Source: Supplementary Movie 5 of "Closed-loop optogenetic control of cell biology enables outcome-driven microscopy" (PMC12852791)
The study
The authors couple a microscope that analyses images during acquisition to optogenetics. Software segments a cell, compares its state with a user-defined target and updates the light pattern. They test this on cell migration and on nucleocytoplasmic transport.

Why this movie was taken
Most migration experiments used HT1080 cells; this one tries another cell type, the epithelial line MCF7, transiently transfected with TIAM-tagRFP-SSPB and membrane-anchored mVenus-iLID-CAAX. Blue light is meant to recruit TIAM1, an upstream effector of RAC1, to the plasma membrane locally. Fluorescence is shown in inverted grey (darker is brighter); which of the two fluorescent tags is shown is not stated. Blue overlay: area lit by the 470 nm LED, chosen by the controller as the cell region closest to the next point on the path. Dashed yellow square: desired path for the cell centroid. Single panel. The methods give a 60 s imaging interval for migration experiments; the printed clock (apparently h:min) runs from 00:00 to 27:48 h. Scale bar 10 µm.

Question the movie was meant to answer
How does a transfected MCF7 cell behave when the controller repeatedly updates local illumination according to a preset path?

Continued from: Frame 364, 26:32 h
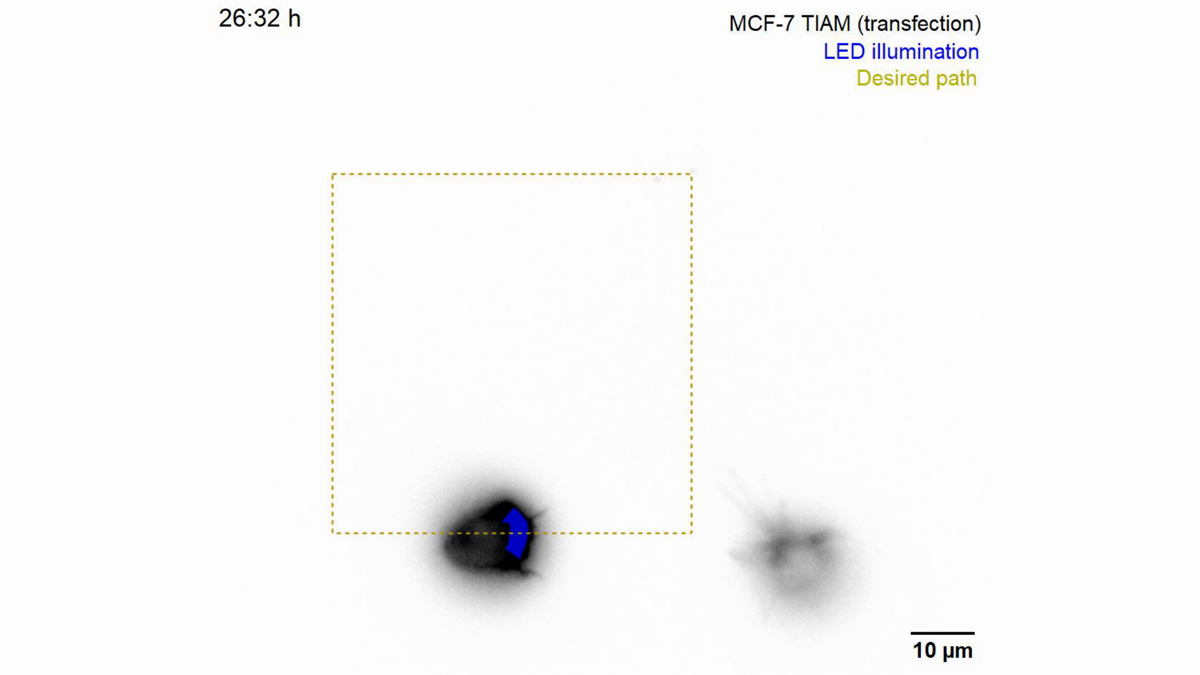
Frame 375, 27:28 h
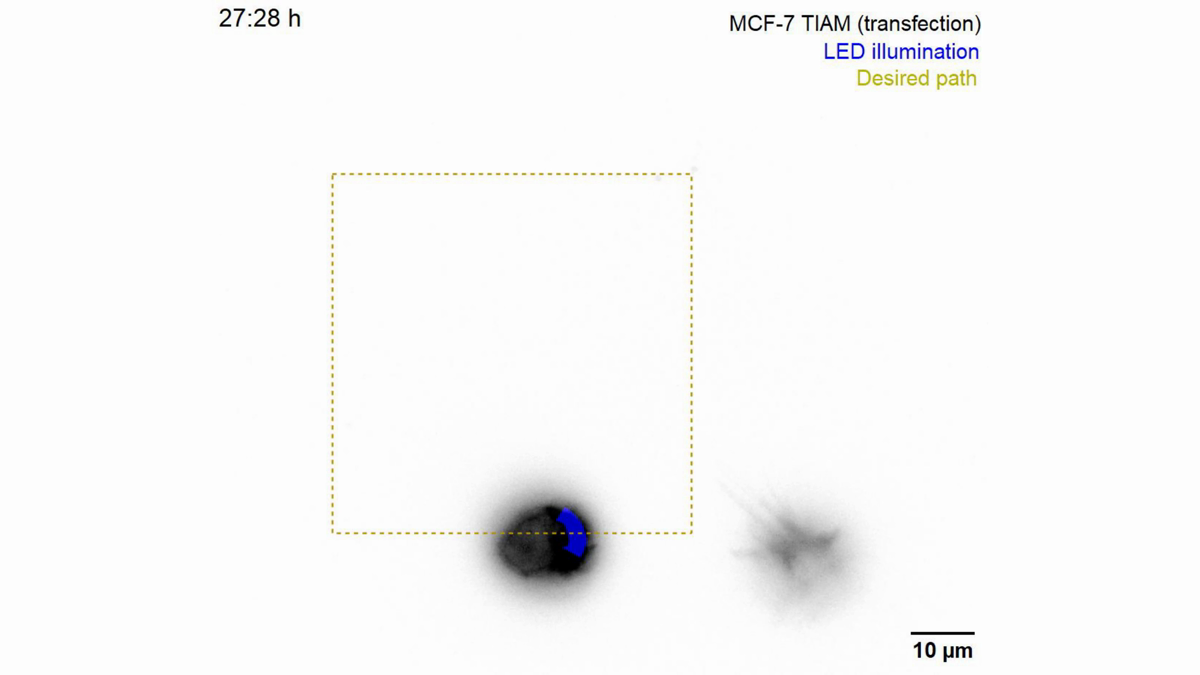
The steered cell keeps crawling along the third side of the path, with its front and rear each gaining about 8–9 µm in 56 minutes, close to its usual pace. The front leads until about 26:56, nearly pauses until 27:04, then moves with the rear and steps ahead again by 27:28, so the body lengthens and shortens by only about 1 µm. This again fits intermittent RAC1-driven actin growth over steadier contraction. The front spikes merge into a point by 26:40, then a ragged edge and, by 27:16, a smooth cap. The narrow rear rounds around the probable nucleus, leaving the dense, reporter-rich zone ahead of it.

The light favours the path-facing flank around 26:40–26:52, yet the point grows just outside it and the body stays 1–2 µm outside the path. Local light is therefore not enough to correct every small drift. The corner is still roughly 15 µm ahead, so no turn is expected yet.

The unlit remnant's pale round body loses definition by 27:28 beneath star-shaped processes, whether by contraction, defocus or death; its fibres still hold.

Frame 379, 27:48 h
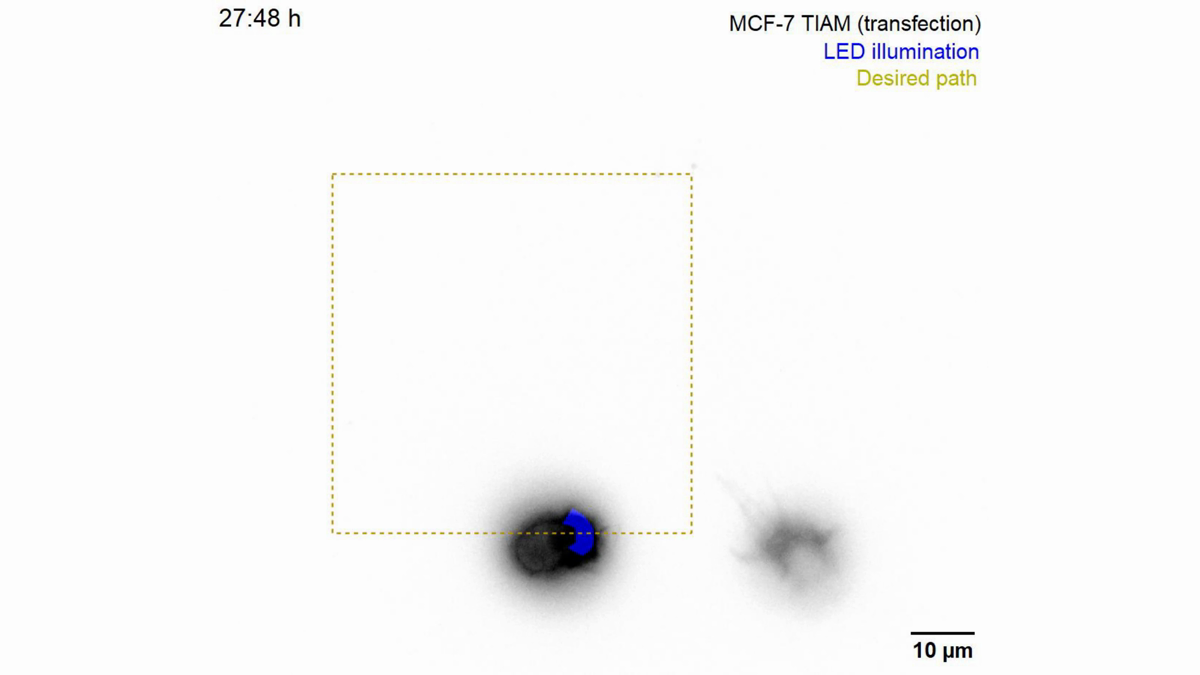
The steered cell ends the recording still crawling along the third side of the path, but slowly. In 20 minutes the front and rear each advance only about 1.5–2 µm, nearly all of it by 27:36, so its length hardly changes and its pace falls to about half that of the preceding hour. The smooth cap turns ragged by 27:40 and carries short spikes by 27:48, probably another pause in RAC1-driven protrusion, with rear contraction pausing too. The corner is still about 13 µm ahead, so the cell has followed roughly two and a half sides with two matching turns. That supports local TIAM1 recruitment reorienting an MCF7 cell's front, but a single cell without an unlit phase cannot fully separate steering from intrinsic motility.

The unlit remnant draws its dense star into an arch over the pale round body, whose outline becomes clearer again. The loss of definition I noted was therefore reversible, probably shape or focus, and not itself evidence of death. It remains tethered and does not crawl, though its dimmer reporter and poor condition make it a weak control.

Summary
In this system, blue light should make membrane-anchored iLID capture SSPB-tagged TIAM1, which activates RAC1 and, in other cells, drives branched actin and lamellipodia. The transfected MCF7 cell starts broadly spread without one clear front (00:00). Its far lobe collapses by 02:12, but for hours its lit protrusions mostly fold back while an anchored tail holds. It crawls slowly by 09:48, and by 12:44 the front pushes along the first side of the path as the long tail is lost. The body still averages only about 4 µm per hour until about 15:00, then about 6–14 µm per hour. One dense, lit front advances in steps while the rear retracts more steadily, probably by myosin contraction. The cell pivots this front at the first corner (18:52–19:32), and its rear realigns by about 21:08. Now short and compact, it turns again from 23:48, realigns by about 25:00, and is still on the third side at 27:48. The dim, unlit labelled neighbour spreads a thin lobe over a round, nearly unlabelled cell, then contracts abruptly, but does not crawl persistently.

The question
The movie answers this partly. After a long slow phase, repeatedly updated light accompanies guided crawling: the MCF7 cell follows about two and a half sides and makes two turns matching the path. The frames at 14:56, 20:28, 24:16 and 27:48 show this, with the front renewed at the lit edge. Two matched turns make chance or persistence alone unlikely. The cell does not close the square, and small drifts are corrected inconsistently. It is also slow: the HT1080 cell in Supplementary Movie 1 circles its path at very roughly 75 µm per hour. With one cell, no dark phase and a poor control, the movie cannot separate light-driven motility from redirected intrinsic motility. RAC1 activity is not measured, and thickness and a saturated front confound apparent TIAM1 recruitment.

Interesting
The faster, persistent run begins only after about 15 hours. The tail has gone by 12:44 without immediate acceleration, so adhesion alone does not explain the delay. Meanwhile the cell's total reporter rises by about half between 08:00 and 15:00, while the neighbour's falls. Rising TIAM1 expression may therefore set when light can steer; I am only moderately confident, because uneven illumination could inflate the rise. Cutting the tail by laser, or comparing cells with different reporter levels, would test it.

The cell turns by pivoting one front, and realigns faster after the second turn, when it is short and tailless. A single polarity zone may compete with rivals, with the trailing rear setting turning time. The pivoting is clear, but the shape effect rests on two turns. Many turns, with RAC1 and myosin reporters, would test it.

The unlit neighbour appears to drape membrane over a nearly unlabelled cell: a faint ring lies beyond its lobe from about 04:40, is gradually covered, and shows again as the labelled cell withdraws after 24:12. The pale disc there is about half as bright as the flat sheet beside it, which argues against a rounded labelled cell. Crawling over an untransfected neighbour is the likeliest reading, though a dim second cell remains possible. Transmitted light, E-cadherin and nuclear markers would separate these.

